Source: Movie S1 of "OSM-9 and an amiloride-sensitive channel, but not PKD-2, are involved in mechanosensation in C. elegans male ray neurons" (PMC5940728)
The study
The authors use calcium imaging in living adult male C. elegans to ask whether the sensory neurons of the tail rays sense mechanical stimulation directly, and which molecules are involved.

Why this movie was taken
It records one type B ray neuron while a fine glass probe (tip about 1 µm) is pushed 15 µm into the tail at rays 1-3, held for 500 ms and withdrawn. This is done twice, at 40 s and 220 s. The day 1 adult male is glued to a coverglass in bath solution. The calcium sensor GCaMP5.0 is expressed from the pkd-2 promoter in all type B ray neurons except R6B. The strain is not stated for this movie; probably the him-5 control strain. Single panel in rainbow false colour (blue presumably low signal, warmer colours higher). 60x objective; imaging stated as 1 frame per second, so 362 frames would be about 6 min. No clock or scale bar is described; which ray neuron is shown is not stated.

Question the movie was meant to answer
What, if anything, does the neuron's calcium signal do over time around each of the two mechanical stimuli?

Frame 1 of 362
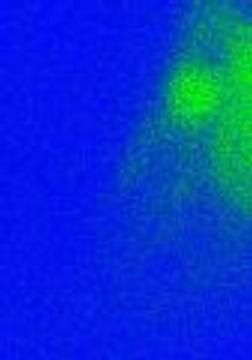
The cell at the centre of this experiment is a type B ray neuron, one of the sensory neurons that help a male keep contact with a hermaphrodite during mating. Each ray houses the endings of an A-type and a B-type neuron. The B-type dendrite runs from a cell body inside the tail to a ciliated ending that, in most rays, is open to the outside at the ray tip. These neurons make the polycystins LOV-1 and PKD-2 and are needed for the response to mate contact, but that need alone does not show whether they sense touch, chemical cues or both.

The probe supplies force without a mate. If force gates channels in the neuron, depolarisation should admit calcium, which would bind GCaMP's calmodulin domain and brighten it. A response could also arrive from neighbouring cells, so a rise alone would not prove direct sensing.

The tail is now unstimulated, 40 s before the first push. One rounded body near its edge, probably a soma, shows moderate signal; a much fainter patch beside it, right along the edge, barely stands out from the tissue and could be another soma at low resting calcium. Either could be the recorded neuron. The broader glow deeper in the tail probably combines other GCaMP-expressing ray neurons, out of focus, with tissue autofluorescence. No dendrite or cilium is resolved, so calcium will be read mainly at somata.

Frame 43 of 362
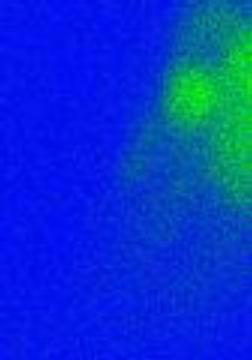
Both candidate cells hold their calcium near rest through the pre-stimulus period. The faint patch at the tail edge stays flat, with no spontaneous rise, and the brighter soma beside it only dims by about 5% in a slow slide. Mild bleaching probably explains that slide better than a fall in calcium, though a small focus change is possible. The tail itself is still, so the baseline is stable enough to judge a response against.

At one frame per second, the current frame falls about 2 s after the nominal first push, yet neither cell has brightened. GCaMP5 generally reports a large calcium rise within a second, so a strong, immediate response that was still under way should probably be visible here. A slower rise remains possible: depolarisation starting in the ray ending must spread to the soma, where calcium has to build up. The probe and its indentation are not visible, so the exact moment of contact is uncertain, and silence this early is not evidence of insensitivity.

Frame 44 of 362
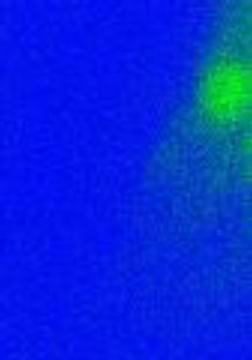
The tail is now being deformed, and its cells are carried with it. Within one frame, about 1 s, the brighter soma, the fainter patch and the tail edge shift together toward the tail's interior, by nearly two thirds of the brighter soma's width, and much of the deeper glow leaves the field. So abrupt a shift in a glued animal, close to the scheduled time, is best explained by the probe pushing in, although the probe is unseen and a tail muscle contraction could look similar. The previous frame was therefore probably taken before contact, not 2 s after it, so its lack of response says nothing about touch sensitivity.

Force is probably now reaching the ray endings and the somata through cuticle and surrounding tissue. Neither cell's GCaMP signal has changed: the brighter soma keeps its level and the faint patch stays at rest. Any calcium entry in the ray endings has not yet reached a soma in measurable amounts.

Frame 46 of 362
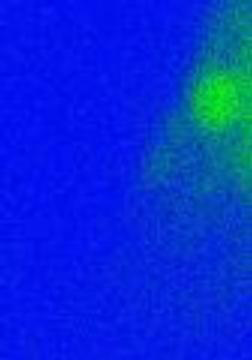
The tail is springing back and carrying its cells with it. The brighter soma and the tail edge move outward again, mostly within the first second and then only slightly. This recovers only about a third of the earlier inward shift. Such a partial return fits withdrawal of the probe after its 500 ms hold, with the cuticle and the tissue beneath it relaxing slowly, or a tail that has slipped on its glue; a relaxing tail muscle could contribute. Force on the ray endings is therefore probably falling, but some strain may remain.

The brighter soma keeps its GCaMP level and the faint patch at the edge is still within or barely above its resting range, so neither cell shows a large calcium rise about 2 s after the apparent push. This makes a strong, immediate somatic response less likely. A weaker or delayed response remains possible if calcium builds up slowly in the soma. The deeper glow hardly returns, because the tail is still displaced, so it says little about whether neighbouring ray neurons are activated.

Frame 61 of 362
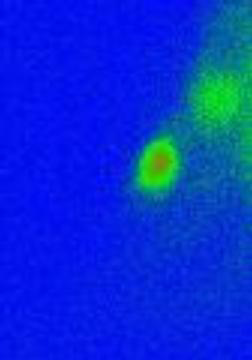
The faint cell at the tail edge has mounted a strong, delayed calcium response and is almost certainly the ray neuron under test. Its GCaMP signal is first measurable about 3 s after the apparent push, is half-way up at 8 s after a steep climb, peaks at 11-12 s and has lost little by 17 s. Its brighter neighbour stays steady throughout, and the tail hardly moves after the first few seconds, so a focus change cannot explain the rise.

The push was meant to last only half a second, so calcium entry or release probably continued after the probe withdrew. Depolarisation may have opened voltage-gated calcium channels, perhaps with store release, while slow clearance could help sustain the high level. The tail has not fully returned to its former position, however, so lingering strain on the ray could also keep the response going. GCaMP5 kinetics alone are too fast to explain such a slow start. Direct touch sensing is possible, but the lag also leaves room for signals from other cells.

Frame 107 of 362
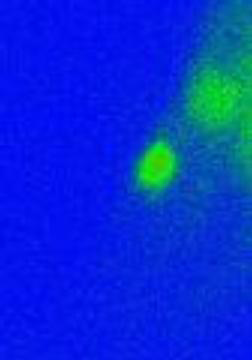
The responding neuron is now lowering its calcium, but very slowly. Its GCaMP signal fades gradually, with the brightest core weakening over these 46 s and no second rise in the sampled frames. About 63 s after the apparent push, the soma still stands far above its near-invisible resting level. The tail stays in place and the neighbouring soma is nearly steady, so drift in focus or bleaching is unlikely to explain most of the decline.

GCaMP5 releases calcium within about a second, so the sensor cannot account for such a long tail. Calcium itself probably remains raised, with pumps in the plasma membrane and endoplasmic reticulum only slightly outpacing continued entry or store release. A half-second push has thus left a signal lasting over a minute, perhaps through prolonged depolarisation. This decay does not reveal whether the trigger was direct touch or input from other cells. If calcium stays this high, the second push will meet a neuron that has not fully reset.

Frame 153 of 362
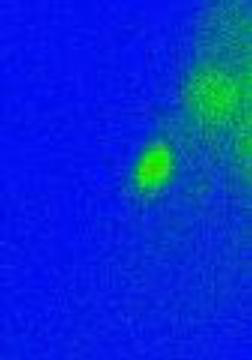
The responding neuron is holding its calcium on a high, almost flat plateau. Over these 46 s its GCaMP signal falls only a little, mainly in the brightest core and early on, and later differences are close to flicker. About 109 s after the apparent push, the soma is still far above its near-invisible rest, while the neighbouring soma stays steady, so the raised state remains specific to one cell.

Calcium entering or leaving stores must now nearly balance the calcium pumped away. Some C. elegans neurons show sustained plateau potentials, in which slowly inactivating calcium channels keep a cell depolarised; something similar could operate here, but voltage is not measured. Mild injury from the 15 µm push could also leave calcium high. The slow fall without a further climb argues against progressive calcium overload, but does not exclude injury. A fresh rise after the second push would show that the neuron remains responsive.

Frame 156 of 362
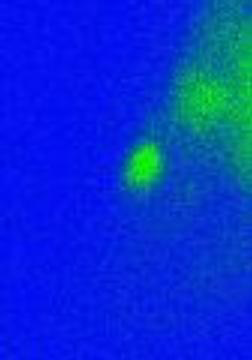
The tail has sprung outward, carrying both somata by roughly a quarter of the responding soma's length within one second, after two still seconds. This comes about 65 s before the scheduled second push and in the opposite direction to the inward shift at the first. It undoes about half of the displacement that the first push left behind, so a delayed release of strain in the tail or its glue is a good explanation; a small contraction of tail muscle in the incompletely immobilised male, or a stage shift, could also do it.

The responding neuron still carries most of its raised calcium, but its GCaMP signal steps down by about a tenth of its height above rest at the same moment. The neighbour dims only a little, so slight defocus may explain part of the dip, and a first loss of calcium the rest; one frame cannot separate them. The stronger glow deeper in the tail is largely tissue moving back into view, not new activation.

Neither neuron shows a calcium rise with this movement, but one second is too short to judge, since the first response took about 3 s to appear.

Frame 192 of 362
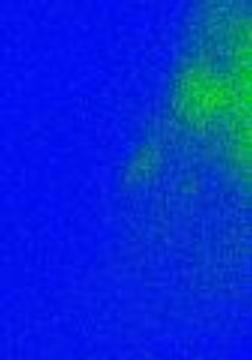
The responding neuron has ended its plateau and is clearing calcium almost back to rest. The fall begins at about the moment of the small tail movement, within a couple of seconds, and runs without a break: its GCaMP signal is half-way down by about 165 and then decays with a time constant near 20 s, leaving a faint outline roughly 2.5 min after the apparent push. The neighbouring soma largely holds its signal and neither cell shifts appreciably again, so defocus or bleaching cannot explain a loss this selective and this gradual.

A long plateau followed by a much quicker fall suggests that calcium supply dropped and pumps then emptied the cytoplasm. The membrane probably repolarised and closed voltage-gated calcium channels, or store release stopped. The coincidence with the tail springing outward raises the possibility that strain left by the push had been helping to sustain the plateau and was then released, but a single coincidence does not show cause.

This recovery argues against lasting injury. With about 30 s left before the second push, the neuron is nearly reset.

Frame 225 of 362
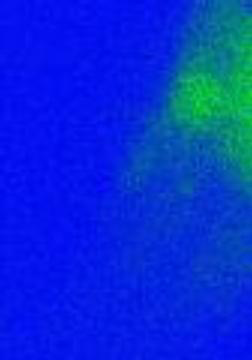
The responding neuron has finished resetting, with its calcium back close to rest before any second response. Its remaining GCaMP signal fades gradually until about 214, after which the soma barely stands out from the surrounding tissue, as before the first rise. Recovery therefore took nearly 3 min, with the last phase slower than the fall that ended the plateau. Pumps and exchangers were probably removing the last excess calcium as entry or store release dwindled. Both cells drift slightly outward, but the neighbouring soma stays bright and well defined, so defocus explains little of the loss.

The current frame is a few seconds past the nominal second push, yet the tail shows no jump like the first. That displacement came about 3 s after its nominal time, so the second push may be just arriving, or a brief deformation may fall between the sampled frames. Given the earlier lag of about 3 s, the neuron's present silence does not show insensitivity or adaptation. Its low baseline should make any new rise easy to recognise.

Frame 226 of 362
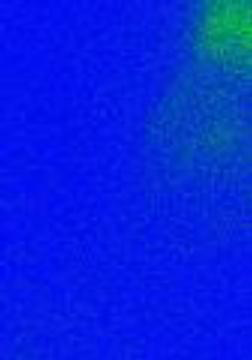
The second push is probably now deforming the tail, carrying both ray neurons with it. Within one second the neighbouring soma slides along the tail by nearly one and a half of its own widths, about twice as far as at the first push, and much of the deeper glow leaves the field. The direction also differs: the first push moved the tissue inward, whereas this shift runs mainly lengthwise, with the lower part of the tail edge also pressed inward. This jump comes 182 frames after the first, close to the 180 s between scheduled stimuli. That timing strengthens the case that the probe, rather than a chance muscle contraction, caused both displacements, and suggests that the previous frame was taken before contact.

Force is probably straining the ray endings and surrounding cuticle again, though not in the same way as before. The responding neuron shows no calcium rise: only faint GCaMP signal remains where the displaced tissue should hold its soma. The loss of signal around it reflects movement, not calcium clearance. Since the first response took about 3 s to appear, this silence cannot yet distinguish adaptation from delay.

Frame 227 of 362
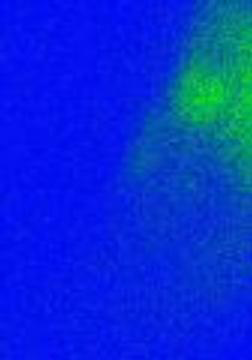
The tail is recoiling from the second push, and the force on the ray endings is probably falling. Within one second the neighbouring soma slides back along the tail by more than its own width, almost to where it was before the push, and the deeper glow returns with it. A jump and recoil within about a second fit the 500 ms hold and largely elastic cuticle and tissue, and make the probe a more likely cause than a chance muscle contraction. The recoil is far more complete than the first, which recovered only about a third of its shift, so little strain should remain this time.

The responding neuron shows no clear calcium rise yet. Only weak GCaMP signal lies along the tail edge beside the neighbour, where its soma should be. The neighbour looks sharper and slightly brighter, but it has just moved back into view, so this is not good evidence of calcium entry. At about 1 s after the apparent push, short of the earlier 3 s lag, the neuron could still be either adapted or building toward another delayed response.

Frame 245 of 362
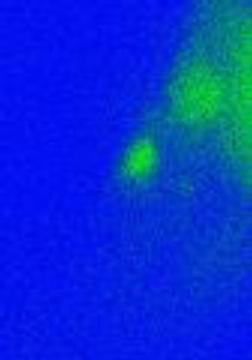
The responding neuron is mounting a second delayed calcium response, so it had neither fully adapted nor lost function after the first push. Its soma is still near rest about 4 s after the apparent push and measurably brighter by 5 s. Its GCaMP signal then climbs steadily until about 15 s and goes on rising more slowly through 19 s. The neighbouring soma stays steady and the tail barely moves, so refocusing cannot explain the rise.

The lag is a little longer than the 3 s of the first response, and the climb is clearly slower: the first was already at its peak 12 s after the push. Two delayed rises, each following a push, make the push the likely trigger and argue against spontaneous activity or one-off injury. The tail had already recoiled almost completely, so calcium builds up here well after most of the strain has gone. This suggests that a brief receptor signal starts a slower process, perhaps regenerative voltage-gated entry or store release. The slower climb may reflect partial inactivation of those channels, incomplete store refilling or a different strain on the ray. Repeatability does not separate direct touch sensing from input by other cells.

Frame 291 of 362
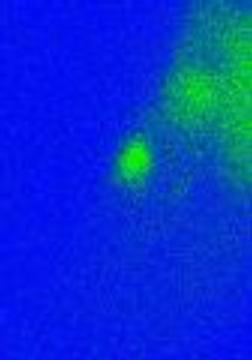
The responding neuron has pushed its calcium higher and entered a second long plateau, lower than the first. Its GCaMP signal reaches 90% of its maximum about 26 s after the second apparent push, against 11 s the first time, peaks near 31 s and then declines only slightly for almost half a minute. The peak stands about two thirds as far above rest as the first did. The neighbouring soma has lost only about 10% of its signal since the first peak, so bleaching cannot account for the whole difference. By 65 s the responding soma looks smaller and weaker while the neighbour is unchanged, so the plateau may be starting to give way.

A second brief push has again produced a calcium elevation lasting about a minute, so the plateau looks like a repeatable property of this neuron rather than a one-time injury effect. It formed this time with the tail almost fully recoiled, so lasting displacement is not needed for it. Entry or store release probably keeps pace with the pumps, perhaps through sustained depolarisation. The slower, smaller response fits channels or stores that have only partly recovered, though the second push also moved the tail farther and in a different direction, so the stimuli are not identical.

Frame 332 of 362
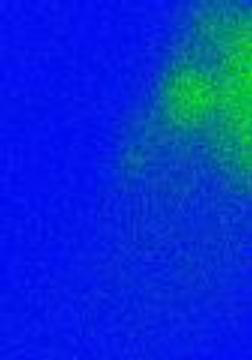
The responding neuron has ended its second plateau and cleared its calcium almost back to rest. Its GCaMP signal begins to drop at about 290, is half-way down by about 303 and then fades more slowly, leaving only a faint soma 106 s after the apparent push. The neighbouring soma keeps its signal and position, so defocus or bleaching cannot explain the loss.

The fall follows nearly the same course as the first, with a time constant of about 20 s, suggesting that clearance by pumps is similar, but it starts about 45 s sooner after the push. What has shortened is the calcium supply, probably because voltage-gated channels inactivated earlier or stores had not fully refilled; a weaker or differently directed effective stimulus is also possible. No abrupt tail movement accompanies this fall, unlike the first, so a plateau can end without one, which weakens the idea that movement ended the first plateau. A second recovery argues further against injury, but does not settle whether the neuron senses force directly.

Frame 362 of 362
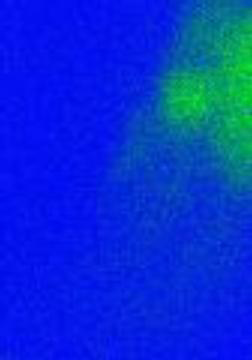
The responding neuron has completed its second reset, with calcium back near rest and no further rise. Its faint remaining GCaMP signal fades slowly, and by about 340 the soma stands out from surrounding tissue no more than it did before the first push, roughly 115 s after the second apparent push, compared with about 170 s after the first. The neighbouring soma and tail stay essentially in place, so this is probably pumps and exchangers removing the last excess calcium.

Across the movie, each brief push was followed by a lag of 3-5 s, a long plateau and full recovery; the second response was slower to rise, about a third smaller and shorter. This pattern fits a brief trigger that starts a slower, self-sustaining and then self-ending calcium process, making lasting injury unlikely. The neighbour's lack of any rise after both pushes means it was insensitive, insufficiently strained, or perhaps not a ray neuron at all. Separating direct force sensing from input by other cells would require blocking synaptic and peptide release; identifying the force-gated molecules would require channel mutants.

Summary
Type B ray neurons send a ciliated dendrite into a tail ray, and force on the ray may trigger calcium entry that GCaMP5 reports in the soma. One soma at the tail edge was near-invisible at rest. The tail jumped inward at 44 s, probably as the probe pushed, and recovered only about a third of that shift within 2 s. The soma's calcium was measurable 3 s after the push, peaked at 55-56 s and declined only slowly until about 155 s. It then fell with a time constant near 20 s and was close to rest by about 214 s.

A second jump at 226 s, mainly along the tail, recoiled almost fully by 227 s and was followed by another delayed rise. This one was measurable after 5 s, peaked at about 257 s at two thirds of the first height, began falling at about 290 s and was near rest by about 340 s. A brighter neighbouring soma showed only slow dimming throughout. Channels or stores probably prolonged each brief trigger, and pumps then cleared the calcium.

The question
The movie answers the question clearly for this cell: calcium rises after each stimulus, with a lag, stays high for about one to two minutes and returns close to rest. The second response is slower, smaller and shorter. The soma is near-invisible in frame 1, bright in 61, faint in 192 and near rest in 227, just after the second push. It is bright again by 245, and near rest in 362. Frames 44 and 226 show the tail displacements that time the pushes, although the probe itself is never visible.

Whether the neuron senses force directly is not answered, because other cells could drive it. Nor does one animal show how typical the response is or which molecules act.

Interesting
First, the somatic rise lags the push by 3-5 s and goes on building after the tail has recoiled. This could mean slow amplification, store release or relayed input; low sensitivity may hide an earlier rise. I am confident of the visible lag but not its cause. Faster imaging of cilium and soma, with synaptic and peptide release mutants, would test it.

Second, the fall began about 110 s after the first push but only about 65 s after the second, and the second climb was about three times slower and a third smaller. Channel inactivation or incomplete store refilling could explain this, but the two pushes strained the tail differently: the second moved it farther, in another direction, and left little displacement. The first plateau also ended, within seconds, as the tail sprang outward at 156 s, so leftover strain may have prolonged it; the second ended with no such movement. Bleaching is too small to explain the whole difference. My confidence is high for the difference and low for the cause. Varying the interval between calibrated pushes, and testing calcium-channel and store-release mutants, would help.

Third, the neighbouring soma never rose. It may be insensitive, less strained or not a ray neuron. My confidence is moderate, because it moved and is blurred. Identifying it with a marker and probing each ray separately would tell.

